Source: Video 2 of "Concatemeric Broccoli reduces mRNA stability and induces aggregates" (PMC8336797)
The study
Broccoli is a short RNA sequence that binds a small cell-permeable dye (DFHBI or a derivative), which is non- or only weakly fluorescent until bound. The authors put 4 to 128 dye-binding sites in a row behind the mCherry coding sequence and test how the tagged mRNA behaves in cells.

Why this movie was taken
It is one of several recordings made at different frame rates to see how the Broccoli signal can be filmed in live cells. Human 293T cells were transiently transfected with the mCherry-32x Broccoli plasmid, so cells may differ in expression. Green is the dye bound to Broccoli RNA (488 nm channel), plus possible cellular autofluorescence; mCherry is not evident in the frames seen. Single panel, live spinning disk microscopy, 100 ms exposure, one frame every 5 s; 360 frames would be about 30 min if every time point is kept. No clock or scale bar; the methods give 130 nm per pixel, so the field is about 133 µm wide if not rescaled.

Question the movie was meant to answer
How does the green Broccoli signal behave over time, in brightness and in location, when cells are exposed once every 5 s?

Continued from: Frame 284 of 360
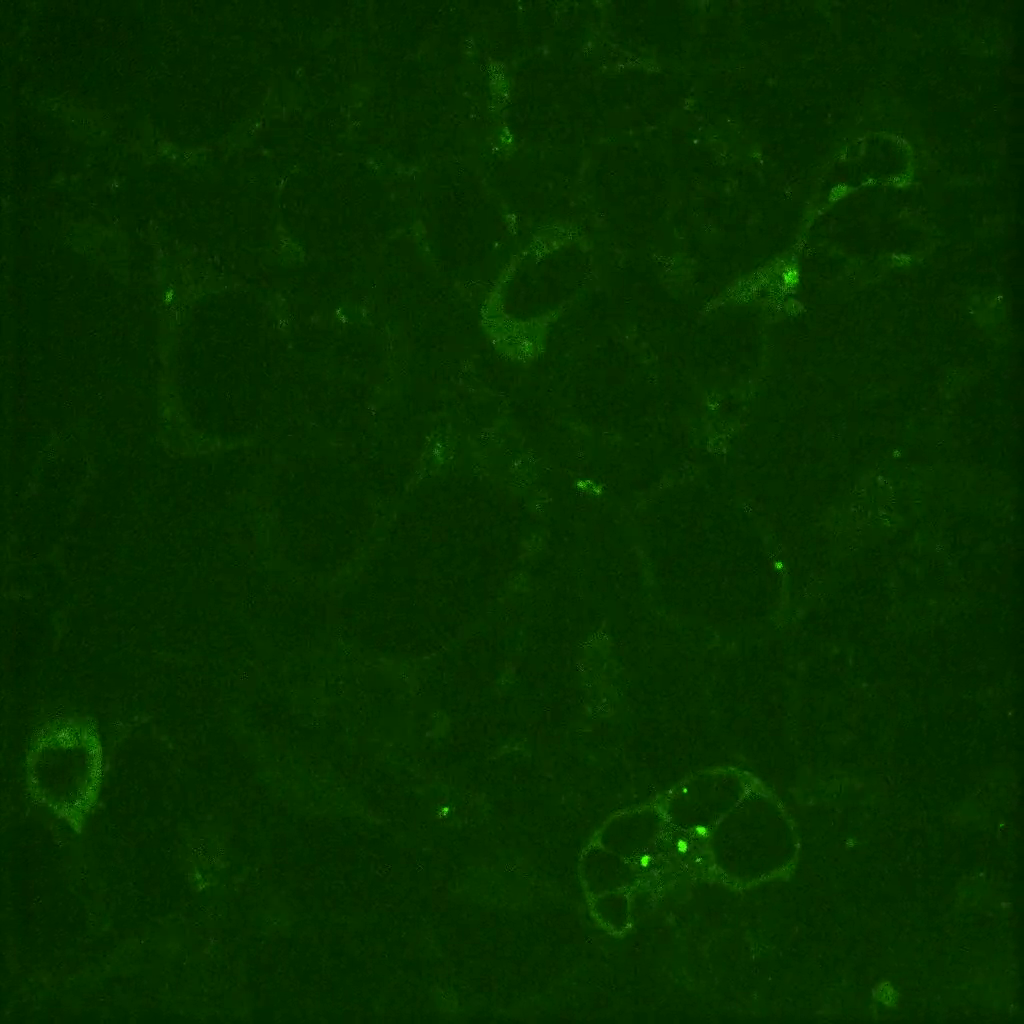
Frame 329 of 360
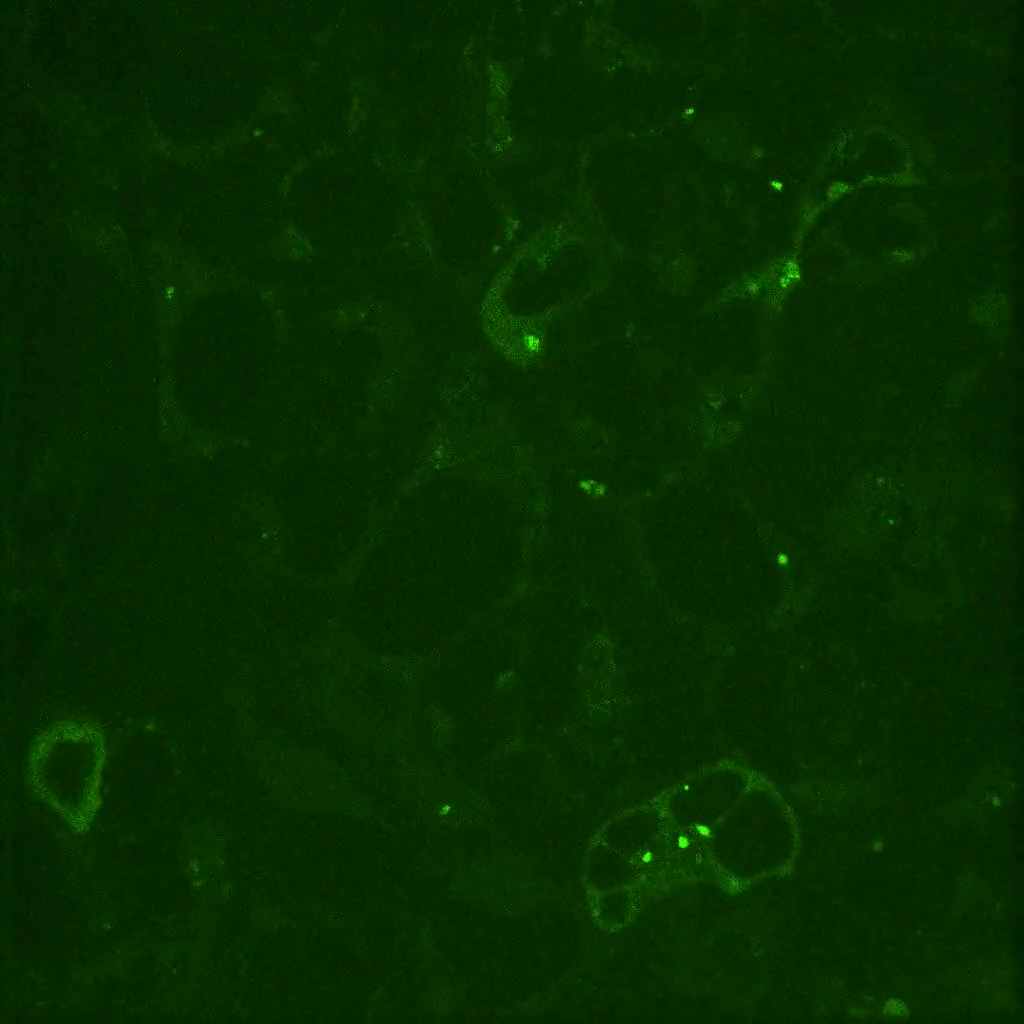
The elongated cell builds up a compact bright body, about 2 µm across, in the cytoplasm near its lower tip. A focus is visible by 35 s, breaks into weaker spots by 75 s, then becomes compact and brightens from about 150 s onward. This is where an earlier focus weakened, so the same body may be returning to focus; vesicles or RNA-containing granules could also be clustering. The cell's diffuse signal remains clear, so the brightening does not require new transcription or visibly empty the cytoplasm of RNA.

The wedge joined to the crescent-shaped cell narrows by about 115 s, and its focus later resolves into several spots, so its spreading was partly reversible. A separate spot beside that strand comes and goes, as a mobile vesicle would.

In the vacuolated cell, the partition between two left-hand compartments is reduced to a short stub. They may be fusing, or the partition may have left focus. The three inner foci persist.

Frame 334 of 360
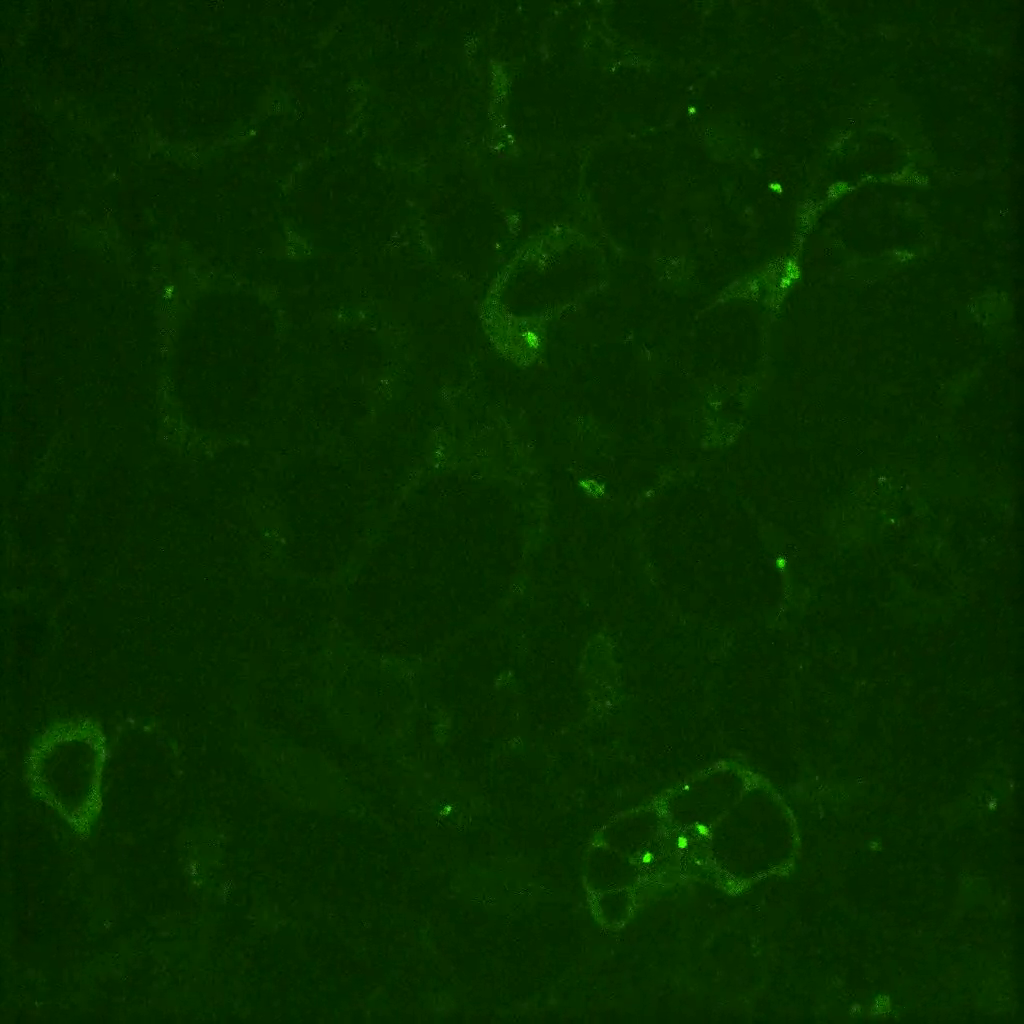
The cells hold their shape and diffuse signal over these 25 s, while the small bodies inside them jostle. The elongated cell keeps its new bright body near the lower tip. It moves by only about half a micrometre and keeps a lumpy outline, so it looks more like a packed group of vesicles or granules than one object. The spots where the wedge meets the strand also stay clustered while their spacing varies slightly. Both groups therefore hold together over several exposures, probably confined by the surrounding cytoplasm, but this does not tell us whether they contain tagged RNA.

The vacuolated cell keeps its three inner foci, and the stub between its left-hand compartments does not grow back into a full partition, so fusion remains possible. A small body at the lower edge of the field shifts nearly 2 µm, mostly within about 10 s, faster than most of the others. Five more exposures cause no clear loss of diffuse signal, which still fits dye exchange.

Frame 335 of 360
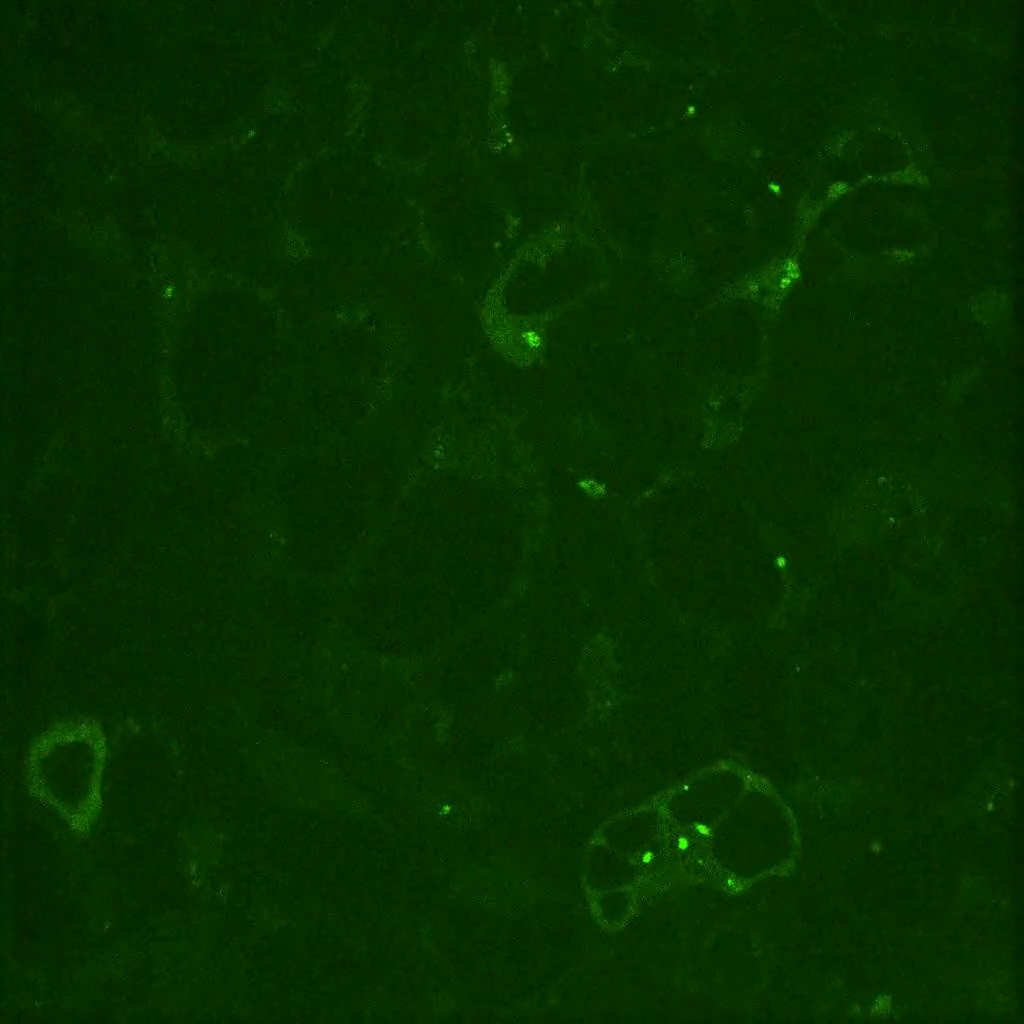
The cells keep their shape and diffuse signal over these 5 s, and the main change is within the groups of small bodies. The elongated cell's bright body stays near the lower tip but now looks like several spots packed around a dimmer centre. The group in the wedge likewise separates into distinct spots without spreading. This modestly supports clusters of vesicles or granules jostling within a confined patch of cytoplasm, although video encoding can also alter such fine texture, and neither cluster can be identified as tagged RNA.

The vacuolated cell keeps its three inner foci and its compartments, while a spot in the rim below its largest vacuole becomes sharper. A rim focus has come and gone there before, so a body returning to focus is likelier than new RNA gathering in one interval. One more exposure causes no clear loss of diffuse signal.

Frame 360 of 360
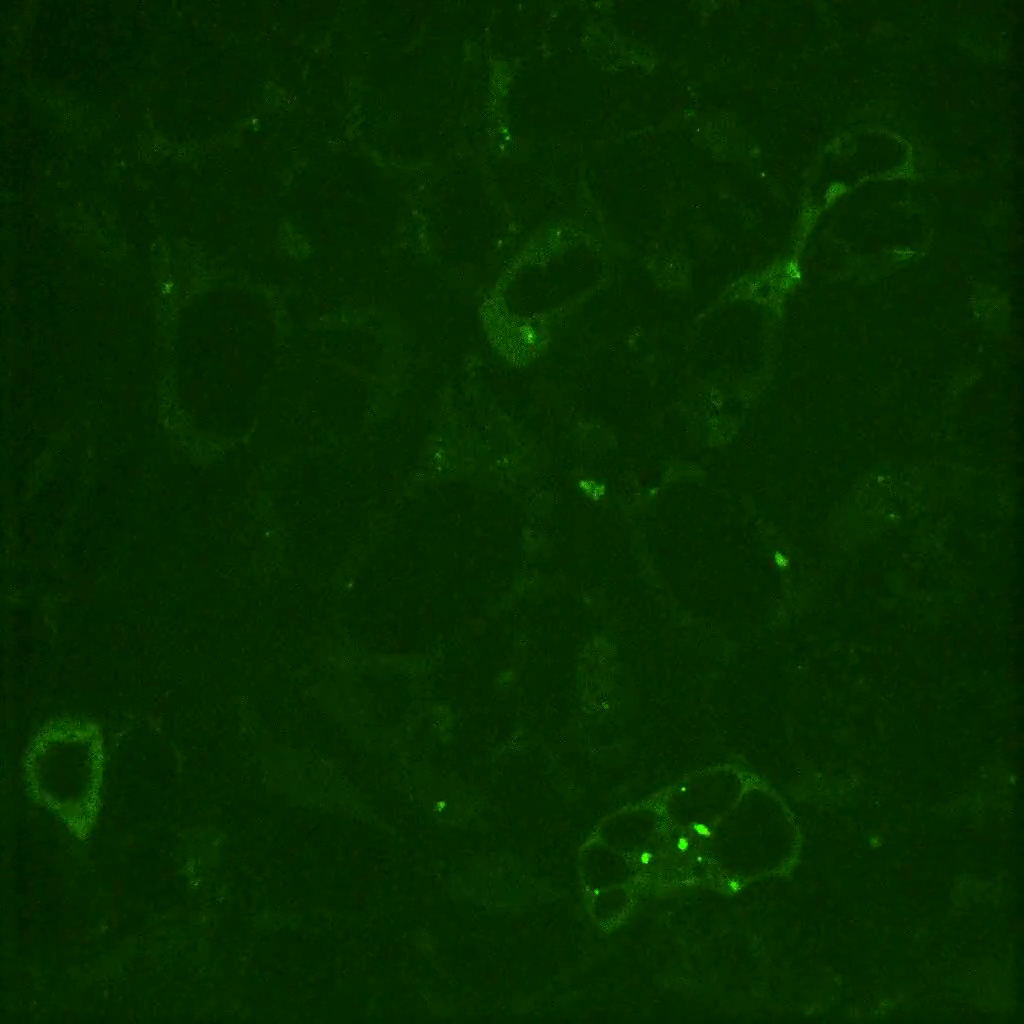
The elongated cell keeps its diffuse signal while the bright body near its lower tip dims, is nearly lost by 40 s, stays weak and then partly returns as a smaller, compact spot by 125 s. That reversal fits a vesicle or granule cluster moving through the focal plane better than bleaching or RNA decay, though partial dispersal and regrouping remain possible. The spot beside the strand weakens by about 25 s and is lost by 50 s, again as a mobile body would be.

The vacuolated cell gains a strong focus in the rim below its largest vacuole within about 20 s and keeps it to the end, where another had earlier disappeared. A body re-entering focus is likelier than new RNA gathering. The partition between its left-hand compartments is visible again by 75 s, so it had probably only left focus; the three inner foci persist.

The wedge's group of spots draws into a smaller focus by about 85 s, and the crescent-shaped cell's loop becomes a thinner, more continuous rim, probably as its cytoplasm shifts around the dark space.

After 360 exposures, diffuse signal is dimmer than at the start but still clear, in the elongated cell about 60% of its first level. That fits dye exchange. Without an untransfected control, nonspecifically bound dye remains possible, and the foci cannot be identified as tagged RNA.

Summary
Transfected 293T cells transcribe mCherry mRNA carrying 32 Broccoli sites, which fluoresce when they hold dye. Excitation converts or bleaches bound dye and fresh dye can replace it, so brightness probably reflects the balance of loss and replacement as well as RNA amount.

Over about 30 min, diffuse signal dropped by roughly a quarter in the first five exposures and more slowly to about 4 min. After that the elongated cell held steady at about 60% of its start, while the vacuolated and crescent-shaped cells kept fading to about 40% as their rims thinned or left focus. Cells kept reshaping. The spindle-shaped cell opened a dark interior that split by about 10.5 min, became single again by about 12.5 min and was ringed by thin cytoplasm by 20 min. Cytoplasm between the crescent-shaped cell and the neighbouring cluster became a strand, then a wedge by about 23 min, which later narrowed.

The vacuolated cell kept three inner foci and did not visibly collapse, while its rim foci came and went; one returned strongly in the last 2 min. A partition is visible again at the end, arguing against the vacuole fusion I suggested earlier. The elongated cell gained a bright body near its lower tip after 25 min, which then largely left view and partly returned.

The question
With one exposure every 5 s, diffuse signal dims early and then lasts for 360 exposures: compare the elongated cell in frames 1, 46, 112 and 360. The companion recordings show why. Filmed continuously, probably just beforehand (S1 Video), these same cells lost over 80% of their diffuse signal within about 20 exposures, yet are bright again in frame 1 here. A second field behaves alike: its labelled cell lost about two-thirds of its brightest signal in 10 consecutive exposures (S3 Video) but kept about three-quarters after 293 exposures at 7 s intervals (S4 Video). Together this supports reversible dye loss with recovery between exposures, and largely rules out stable autofluorescence as the source in the bright cells.

Location changes mainly through cytoplasmic reshaping and local movement of foci (frames 112, 152, 284, 360), with no clear directed RNA transport. Focus shifts confound brightness, and 5 s is probably too slow to follow single mRNAs. Without dye-free and untransfected controls, dye bound to something other than Broccoli cannot be excluded.

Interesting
1. Two kinds of bright body share this field. Under continuous exposure, the large foci of the vacuolated cell and the neighbour's cluster lost about 90% or more of their light, and they are bright again here in frame 1. Several bodies in dim cells, such as the cluster at the upper left in frame 1 and the isolated spot beside the vacuolated cell, kept more than half. The first kind probably hold exchangeable dye, perhaps on RNA; the second are probably autofluorescent, such as lysosomes. Moderate confidence. Test with a lysosome marker, FISH against mCherry mRNA, and dye-free and untransfected cells.

2. The vacuolated cell remodels for 30 min without collapsing, and its inner foci stay among the partitions. This could be tolerated stress from transfection or expression, or slow dying; one of its dark compartments may also be the nucleus. Confident of the persistence, unsure of the cause. Test with nuclear, viability and endolysosome markers, z-stacks, and mock- and untagged-mCherry-transfected cells.

3. The crescent-shaped cell and the wedge are joined by a labelled strand, clear in frames 152, 284 and 360. They could be one stretched cell or two cells linked by a bridge, or simply overlap. Low confidence. Test with a membrane dye, a nuclear stain and z-stacks, then photobleach a cytoplasmic fluorescent protein on one side.

